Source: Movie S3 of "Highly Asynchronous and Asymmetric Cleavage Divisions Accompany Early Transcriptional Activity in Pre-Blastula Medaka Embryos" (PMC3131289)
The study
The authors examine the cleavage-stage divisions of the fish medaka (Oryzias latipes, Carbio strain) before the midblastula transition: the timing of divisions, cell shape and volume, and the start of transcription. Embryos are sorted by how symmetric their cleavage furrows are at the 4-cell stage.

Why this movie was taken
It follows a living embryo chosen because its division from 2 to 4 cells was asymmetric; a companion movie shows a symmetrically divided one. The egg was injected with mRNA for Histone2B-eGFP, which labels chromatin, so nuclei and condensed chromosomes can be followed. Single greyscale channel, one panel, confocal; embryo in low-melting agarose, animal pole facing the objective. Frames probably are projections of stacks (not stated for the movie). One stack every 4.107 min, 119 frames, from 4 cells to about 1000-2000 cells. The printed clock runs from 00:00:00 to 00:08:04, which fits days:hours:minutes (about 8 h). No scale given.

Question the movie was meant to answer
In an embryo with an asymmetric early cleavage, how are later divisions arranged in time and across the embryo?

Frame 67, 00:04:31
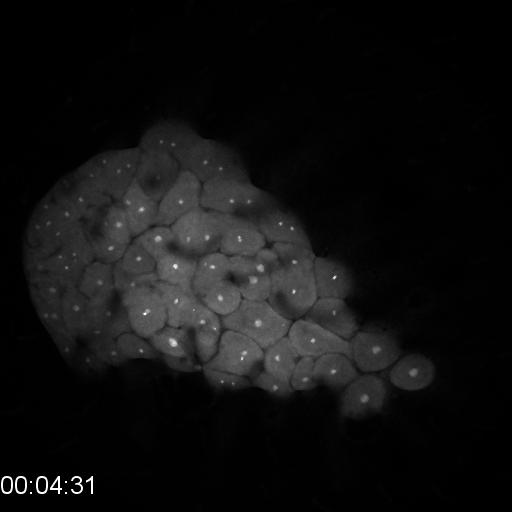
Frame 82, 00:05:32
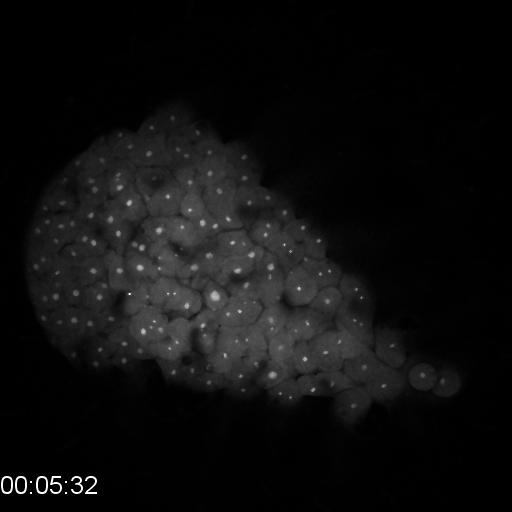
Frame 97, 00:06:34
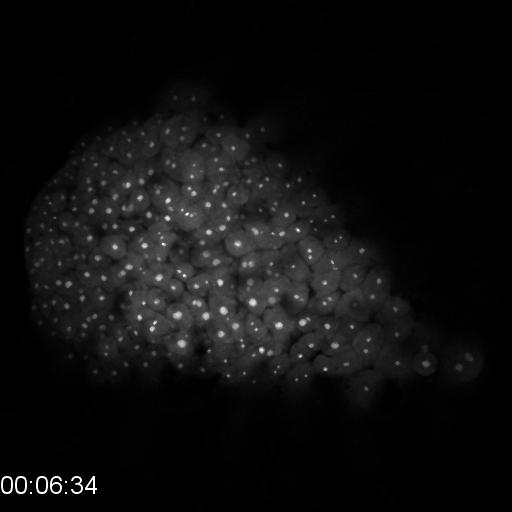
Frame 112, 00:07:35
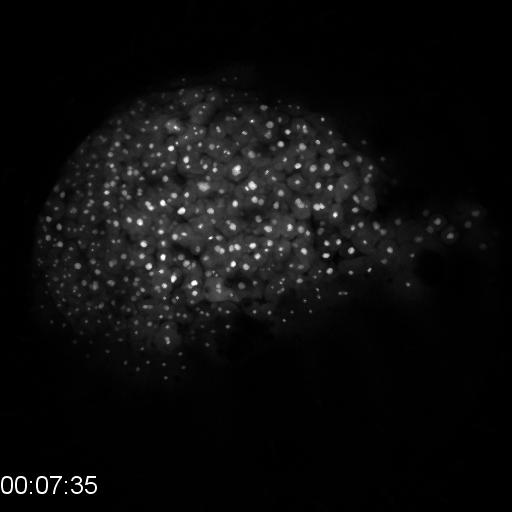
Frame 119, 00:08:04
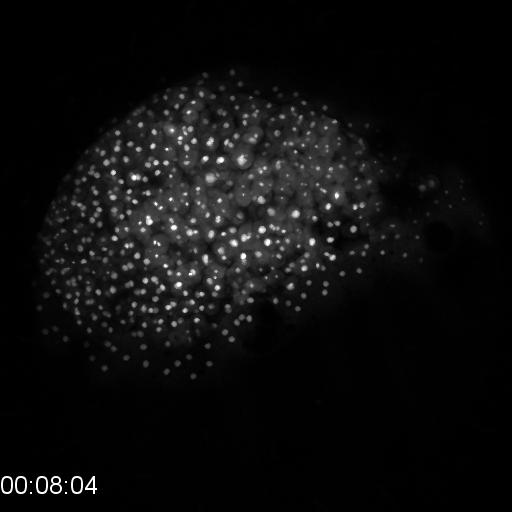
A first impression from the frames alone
Separated chromatin groups close up again into a double-lobed nucleus that persists. Seen: a central pair separates by about 6:30, then the two groups lie closer and swell into a double nucleus by 6:50; especially large, sometimes double-lobed nuclei remain in this area to 8:04 without a visible division. Inference: failed cytokinesis with nuclei drawn together, or post-mitotic fusion, giving a tetraploid cell. Other medaka blastulae have large polyploid-like nuclei attributed to fusion (cited in the notes), and here the route may be visible in time. Overlap of two cells in depth is the main alternative.

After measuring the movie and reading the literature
Nuclei seem to rejoin; one cell then splits three ways
In the named medaka cell the two nuclei that seem to rejoin probably sit in separate overlapping cells, but in another cell of the same embryo two sister nuclei closed up, condensed as one body and then gave three chromatin groups, as a failed cell division would.

Does a cell beside the slow central cell divide its chromosomes and then take them back into one nucleus? For the named cell, probably not. A second cell in the same embryo may have done something close to it.

The named pair does separate and close in the image: one plate at frame 93, groups 8 px apart at 95-96, then touching lobes for about 40 min. But the lobes never become one nucleus. At frame 110 one lobe is a rod while the other is still a large nucleus; the second forms its plate at 115-116 and divides at 117-118. Nuclei in shared cytoplasm normally enter mitosis together (established knowledge), so a lag of about 12 min suggests two overlapping cells (inference). The double nucleus at 8:04 is the slow neighbour, which remains undecided.

The symmetric embryo of Movie S2 shows re-closing at least as often by the same rule, 9 of 99 against 5 of 87. Of five S2 pairs followed, two gave separate bodies, one lost its lobes about 4 frames apart, and two are unclear. Re-closing alone is therefore not evidence of failed division. Comparable stills in the paper are maximum intensity collapses.

Looking at all five main-movie events changed the picture. One is a tracking error, two do not reach the next mitosis, one is the named pair. The fifth, at the lower-left edge, passes the test the first reader proposed. Its sister nuclei lie 6-8 px apart within one rounded bright area, touch at 105-106, make a C-shaped nucleus, condense to one compact body at 113-114, and appear as three groups in frames 115-118. This is 1 of 5 events in one movie.

What is seen is the closing, the single body and the three groups. What is untested is whether a furrow failed, the DNA content, the number of poles and the cause. The furrow measure showed no dark line, but normal close pairs show none either. The joint body is about 1.5 times as bright as the earlier plate, yet depth changes brightness. One of the three products looks double, so two stacked cells dividing together remain possible.

The paper reports neither event. Apposed nuclei after failed cytokinesis are known in zebrafish Aurora B mutants, and tripolar mitosis in human embryos; no medaka case was found in my searches. I give 75% to overlap for the named pair and 55% to a failed division followed by a three-way one in the lower-left cell.

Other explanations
1. Named pair is binucleate: about 15%; against, the phase lag. 2. Named pair is fused: about 3%; two lobes persist. 3. Named rod is an unrelated nucleus: about 7%; depth unknown. 4. Lower-left cell is two stacked or touching daughters whose plates coincide and then divide, two of four products overlapping: about 30%; for, one product looks double; against, a single compact peak for 2 frames and one rounded area. 5. Lower-left cell is a marginal cell open to the yolk, where nuclei may share cytoplasm normally: about 10%; it lies at the edge but looks rounded. 6. Slow neighbour (243,160): binucleate or divided in depth, undecided; its lobes condense together in 118-119.

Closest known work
PMC2686166 (opened, passages): zebrafish Aurora B mutants, closely apposed or multilobed nuclei after failed cytokinesis; same appearance, but mutant, membrane-labelled, and no follow-up to a tripolar division in the passages read. This is the nearest.
PMC5575028 (opened, passages): tripolar mitoses, one blastomere to three cells, relatively common in early human embryos; same outcome, other species, not shown there after nuclear re-closing.
PMC5374399 (opened, passages): Drosophila maternal-haploid nuclei collide at mitosis and change ploidy; not sisters.
PMC10834446 (opened, passages): medaka cleavage, no segregation errors in the first 4 divisions (n = 18); binucleation not in the passages returned.
PMC6811537 (abstract only): tetraploid mouse blastomeres rarely make multipolar spindles.
PMC3131289 (opened): the source.
Left as new, if real: the sequence re-closing, joint plate, three groups in one cell of an otherwise unperturbed, mRNA-injected medaka embryo. No medaka precedent was found.

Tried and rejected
Furrow test: brightness along the equator over brightness level with the nuclei. Lower-left cell 0.97-1.10 in frames 95-107 (no dark line); normal pairs median 0.91 (n = 58). But normal pairs under 11 px apart also give 1.01 (n = 9), and the named pair gives 0.89-1.08, so the test does not discriminate and does not support failure.
Brightness as DNA: the named pair's sum swings 5,300 to 14,500 with embryo motion; the lower-left joint plate sums 3,146-3,549 against 2,177 at the earlier plate, about 1.5-fold, not used as ploidy.
Strict re-closing count: of 5 main-movie events, (58,182) is a tracker error (two nuclei already present), (98,272) and (93,291) stay bilobed to frame 117 without a next mitosis, the named pair condenses out of phase, and one gives three groups. The rule also contains errors in S2, such as the pair at (307,332), which overlaps visibly but resolves.
Enrichment in the asymmetric embryo: not found (5/87 against 9/99). My first submission called everything a projection effect; opening the remaining events overturned that for one cell.

